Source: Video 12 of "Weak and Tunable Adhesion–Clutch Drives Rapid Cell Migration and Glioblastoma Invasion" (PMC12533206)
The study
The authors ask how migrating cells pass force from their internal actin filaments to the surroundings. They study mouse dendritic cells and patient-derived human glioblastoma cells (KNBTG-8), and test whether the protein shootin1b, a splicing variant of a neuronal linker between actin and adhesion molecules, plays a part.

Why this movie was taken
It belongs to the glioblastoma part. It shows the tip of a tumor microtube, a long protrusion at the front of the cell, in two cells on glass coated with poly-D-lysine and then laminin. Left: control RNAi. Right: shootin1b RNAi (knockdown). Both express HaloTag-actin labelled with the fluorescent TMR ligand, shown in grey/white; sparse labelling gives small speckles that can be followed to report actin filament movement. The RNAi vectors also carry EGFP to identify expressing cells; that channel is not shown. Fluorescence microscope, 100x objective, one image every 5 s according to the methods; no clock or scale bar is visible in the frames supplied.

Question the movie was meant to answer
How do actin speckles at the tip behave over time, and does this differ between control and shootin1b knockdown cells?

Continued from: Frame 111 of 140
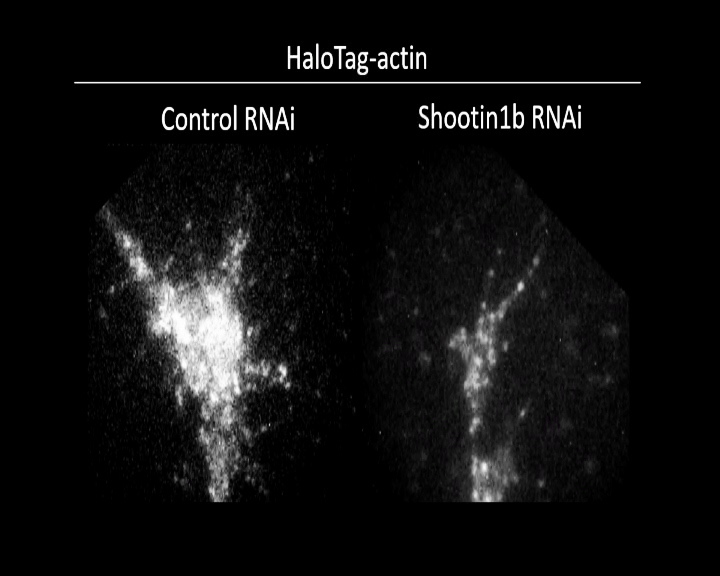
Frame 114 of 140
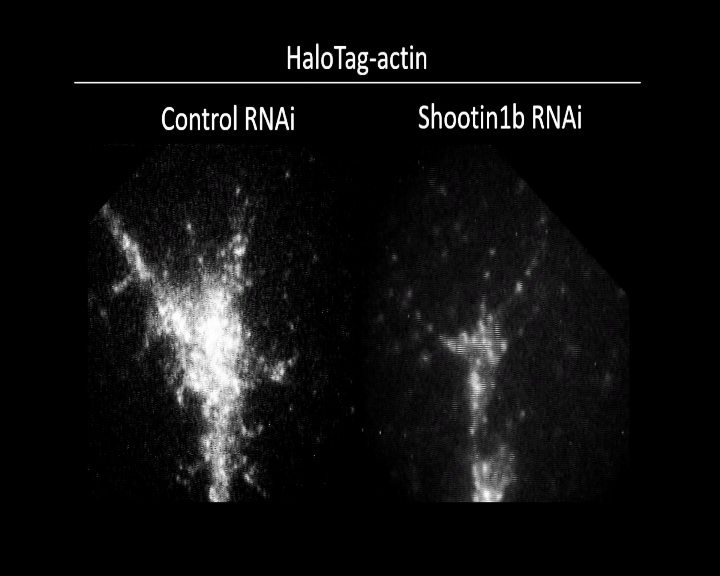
The knockdown tip shifts actin from its front process into its core and flank. The front process abruptly loses most of its label near the core, leaving sparse puncta. The core broadens into a T shape, with a pointed flank and a short row of puncta beyond it, and the shaft below regains a nearly continuous streak, so the loss I described there was transient. The suddenness fits a change of focus or label turnover better than transport. The brightest punctum in the front process edges inward only slightly over so few exposures.

The control tip fills the thin side process on its long branch into a short spike, probably by assembling or bundling filaments, and a small hooked process sharpens beside the shaft. The opposite flank process loses its inner puncta, and its outer cluster shifts slightly toward the core, as does the separate punctum farther out, so local turnover runs alongside slow inward flow. Interlacing blurs fine speckle motion here, and faster slipping in the knockdown remains unsupported.

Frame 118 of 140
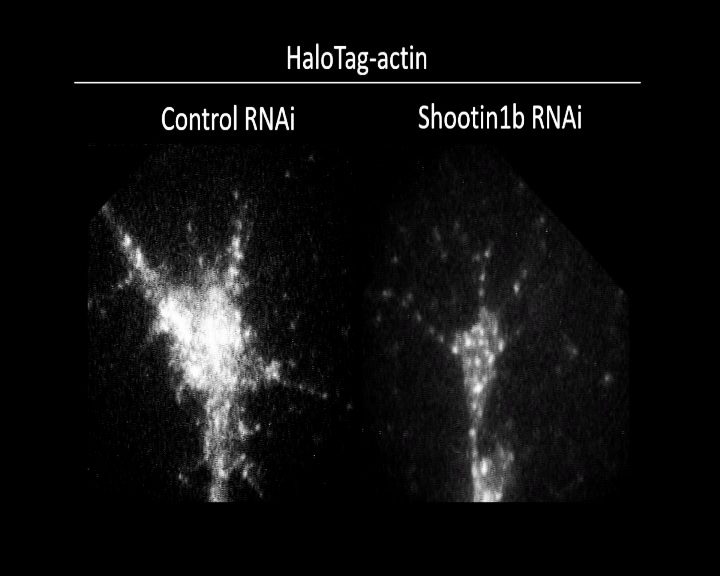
The control tip reveals a long, thin process on the flank opposite the long branch: a faint beaded line appears beyond the outer actin cluster, then sharpens into a row ending in a bright punctum. It appears along most of its length at once, so a process swinging or coming into focus, or gaining label, is more likely than a filopodium polymerizing outward from the cluster. A punctum had already been creeping inward along this line, which suggests that the process was present but poorly labelled. The cluster, which edges toward the core, may mark a base or branch point. The spike on the long branch fades again.

The knockdown core refills from a T into a speckled kite, and its neck narrows to a beaded strand, probably through renewed assembly or label incorporation. A straight row of puncta fills in ahead of it, while the slanting front process loses outer label and its brightest punctum edges only slightly inward. Slow inward flow and local turnover continue in both tips, without a difference in speed that would reveal faster slipping.

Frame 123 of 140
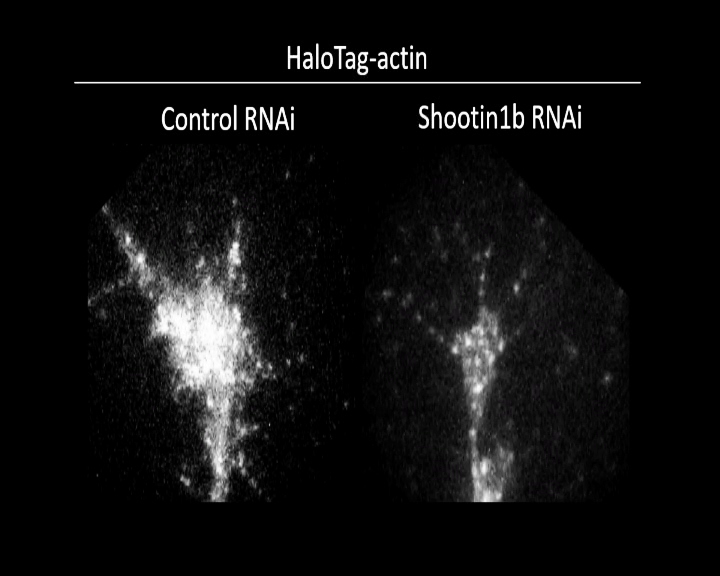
The control tip keeps turning over actin in its outer processes while its core and main branches hold. The thin flank process revealed last time fades along its whole length at once, and the cluster I took as a possible base or branch point breaks into small separate puncta, so that site was short-lived. Loss of focus or label turnover explains this better than retraction from the end. The side process on the long branch fills again into a beaded line reaching farther out, and the hook beside the shaft becomes a short spike. The front branch gathers actin into a brighter patch that moves toward the core, as rearward flow would carry it, with local assembly or bundling perhaps adding to it. The long branch's two bright patches barely move, as gripped filaments might.

The knockdown shows essentially no change, down to its finest puncta. After such constant remodelling, its sequence has almost certainly stopped on a held exposure, so this stillness does not indicate anchored filaments, and the cells cannot be compared here.

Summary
Each glioblastoma cell probes laminin with a microtube tip where actin filaments assemble, turn over and flow rearward. Clutch proteins that couple this flow to adhesions are expected to turn it into traction, as in neuronal growth cones. The frames carry no clock.

Both tips are static until about frame 41 because one opening image is held. From then on, speckles in the thin processes of both cells move toward the core, while new label appears farther out. Nearly all followed speckles that moved in these processes went inward: 91 of 95 tracks in the control and 34 of 35 in the knockdown. The control tip keeps its core, long branch and front branch throughout, while actin in its finer processes fades and returns. The knockdown tip reshapes more visibly: its fan of spikes (frame 51) becomes a compact speckled core (56–60), then a slender body (81), a T (114) and a kite again (118). The knockdown sequence stops at about 119 and the control at about 122. Neither microtube clearly advances, so flow and turnover occur within established protrusions.

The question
Partly: the movie shows rearward flow in both cells, but not clearly that knockdown changes it. Median speckle speed per video frame is nearly the same on screen, with overlapping ranges, although speeds vary between processes. This does not show equal real speeds. No scale is given, and the control's coarser grain hints that the magnifications may differ. The panels also do not advance together: the control steps through roughly 40 distinct exposures and the knockdown nearly 60 over a similar number of frames, with an apparent jump in the knockdown at 87. Blocking the coupling of shootin1a, the neuronal form, to L1 speeds flow in growth cones (PMC6080949), so faster slipping is a reasonable prediction. Testing it here needs kymographs from calibrated originals of many cells; each condition has one cell, and dense control label hides the core.

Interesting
1. The control's long branch carries bright actin patches at nearly the same places at frames 81, 105 and 123, while speckles in nearby processes flow inward. They may mark local adhesions that hold filaments; stuck label is possible. Confidence is high for persistence, low for cause. Imaging actin with paxillin or L1 and traction-force microscopy would test this.

2. The side process on the control's long branch reappears along roughly parallel, slightly shifted paths at frames 1, 81 and 123, and puncta run inward along it between about 77 and 105. A lasting membrane process may contain flowing actin that gains and loses label, rather than a filopodium repeatedly regrowing. Confidence is high for the inward runs, low for a single lasting process, because focus could explain its returns. A membrane marker with rapid z-stacks would decide.

3. The knockdown shaft keeps a second actin-rich swelling behind its thin neck throughout, and shaft puncta drift toward it. It could be a varicosity, a branch site or a wider part of the cell. Confidence is high that it persists, low about its nature. Wider-field imaging with microtubule and nuclear labels, across many control and rescued cells, would show what it is and whether shootin1b matters.

